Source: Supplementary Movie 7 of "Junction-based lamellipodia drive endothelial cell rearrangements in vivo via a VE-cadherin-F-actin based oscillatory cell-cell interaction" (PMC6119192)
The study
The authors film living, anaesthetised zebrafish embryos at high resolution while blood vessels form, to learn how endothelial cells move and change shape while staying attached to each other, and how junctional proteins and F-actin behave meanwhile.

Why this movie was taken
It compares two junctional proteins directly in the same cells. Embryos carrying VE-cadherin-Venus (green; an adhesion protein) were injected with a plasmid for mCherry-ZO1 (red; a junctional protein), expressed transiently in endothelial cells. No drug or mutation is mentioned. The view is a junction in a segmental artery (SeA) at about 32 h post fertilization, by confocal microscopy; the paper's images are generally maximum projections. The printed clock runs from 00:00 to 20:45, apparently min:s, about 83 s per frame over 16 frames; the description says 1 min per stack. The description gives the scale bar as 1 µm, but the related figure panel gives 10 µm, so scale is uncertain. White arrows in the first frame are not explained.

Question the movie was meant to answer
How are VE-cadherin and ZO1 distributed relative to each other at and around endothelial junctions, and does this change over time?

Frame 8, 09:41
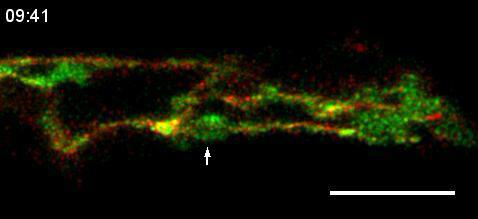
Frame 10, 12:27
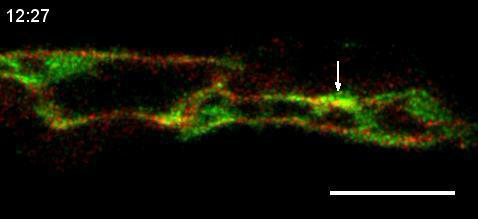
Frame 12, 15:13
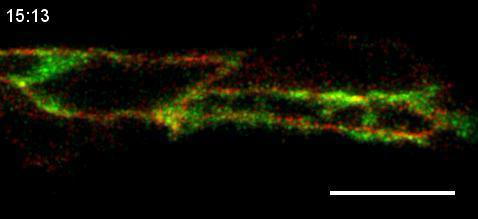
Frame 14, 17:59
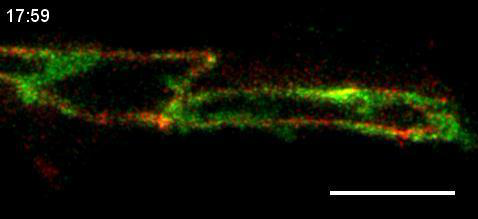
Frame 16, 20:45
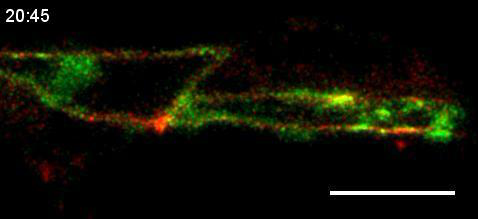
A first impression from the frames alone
ZO1 rises while VE-cadherin falls at a vertex, uncoupling the two proteins in the opposite direction to the bulges. Seen: a long-standing cluster rich in both proteins becomes compact and ZO1-dominated from about 16:36 onwards; the earlier analysis puts the ratio at about 0.8-0.9 at 15:13 and 2.5 at 20:45. The lower side of the wide loop shortens over a similar period. Inference: ZO1 may be recruited to or retained at a tension-bearing vertex while VE-cadherin moves into the adjoining contact. The background anticipates differences in reach, but not a ZO1-enriched, VE-cadherin-depleted vertex. Saturation of the early cluster and tilt limit confidence.

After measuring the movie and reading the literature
Two junction proteins briefly part at a corner
At one corner between zebrafish blood-vessel cells, seen once, the scaffold protein ZO1 gathers into a compact spot over about six minutes while the adhesion protein VE-cadherin stays roughly level; the corner was already ZO1-rich on its left when filming began, and what causes the change was not tested.

The tests that the tension reading needs, vertex recoil, myosin inhibition and unclipped 3D amounts, cannot be run on this movie. The one prediction that can be checked, that VE-cadherin moves into the adjoining contact, came out against it: VE-cadherin in that contact rose appreciably in 0 of 135 measurement boxes.

What is seen is one event at one corner. A compact ZO1-rich spot forms at the foot of the oblique contact between frames 12 and 16. Foot red rises in 135 of 135 boxes, by a median of 1.87-fold, while the field as a whole dims in red. On the red peak the red/green ratio climbs from about 0.9 to 3.0. Late clipping understates this. The opposite fall in VE-cadherin is not established: green in the fixed foot box is level until the last frame and drops below 0.8 in only 37 of 135 boxes. So ZO1 rises while VE-cadherin stays roughly level.

Several measurements narrow the claim further. The old cluster disperses before the compact spot appears at its lower edge. The left of the corner was already ZO1-rich, and clipped, at the start, and the paper's Fig. 5e shows a compact ZO1 node there at time zero. Patches where red rises and green does not occur in all 11 intervals tested, and the foot is one of three in its interval.

My preferred explanation is ordinary remodelling: ZO1 condenses at the foot, partly from the contact beside it, whose red falls in 135 of 135 boxes. The neighbouring VE-cadherin-rich bulge shrinks to half its width just before, which suits the paper's protrusion and junction-merging model. But the gain at the foot usually exceeds the loss beside it, so a closed local transfer is not shown. The close rival is geometry. The lower contour is red-rich on the left and green-rich on the right throughout, left-contour red also rises late, mCherry-ZO1 is transiently expressed, and only a maximum projection is available.

No other movie of the paper shows both proteins; of the two opened, none could test it. The nearest paper is the source itself, which already reports that ZO1 and VE-cadherin distribute differently here. What is left is a single later ZO1 spot, with cause and mechanism untested.

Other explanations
R1. Tension-driven ZO1 recruitment with VE-cadherin moving into the adjoining contact (about 8%). The tests it needs (recoil after ablation, myosin inhibition, 3D unclipped amounts) cannot be run here. The one part testable came out against: oblique-contact green rises above 1.15 in 0 of 135 boxes (median 1.03, range 0.96-1.04). For it: only that tricellular contacts are proposed anchor points in these vessels.
R2. Projection, depth or mosaic geometry: red-rich and green-rich membranes slide apart or overlap differently (about 35%). FOR: fixed red-left/green-right boundary throughout; transient injection and maximum projection; red gain exceeds neighbouring loss; left-contour red rises 24 to 35k over f12-16, so sliding from the left is not excluded; red and green centroids separate by 11 px in x at f16. AGAINST: spot intensity itself rises to clipping, above anything left of it at the time.
R3. Red-only aggregate or autofluorescent object superposed on the foot (about 8%). FOR: such blobs exist, e.g. (65,164) f13, R/G 10.8. AGAINST: grows in place and continuous with the contour.
R4. Saturation, bleaching, gain or channel shift (about 4%): argued against by checks.

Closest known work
PMC6119192 (source, opened): nearest. Same embryo, pair and corner, and the principle that ZO1 and VE-cadherin distribute differently. Left as new: only the later reappearance of a ZO1-rich spot at f13-16 with VE-cadherin roughly level.
PMC11550478 (opened): Cdh5-Venus with ZO1-tdTomato live in zebrafish; strong colocalisation during patch-to-ring change; no ZO1-enriched corner in passages read.
PMC11564304 (opened): oscillatory actomyosin constrictions straighten ZO1-labelled junctions; no ZO1/VE-cadherin ratio in passages read.
PMC8380458 (opened): tricellular junctions proposed as anchors; ZO1 and VE-cadherin colocalise in rasip1 mutants.
PMC7383227 and PMC5680264 (abstracts only): ZO-1 bears load; VE-cadherin tension sensor in zebrafish.

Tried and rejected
Exact local transfer of ZO1 with conserved total (my first reading, from one box): weakened by 135 boxes, gain usually larger than loss. VE-cadherin moving into the contact: 0 of 135 boxes. Channel shift, bleaching, gain: argued against (a check crashed and was replaced). Saturation creating the late ratio: rejected, but it biases the early baseline. Movie 6 brightest-ZO1 measure: 2.0-2.9 times the median, uninformative about the ratio. Movie 5 has no ZO1.

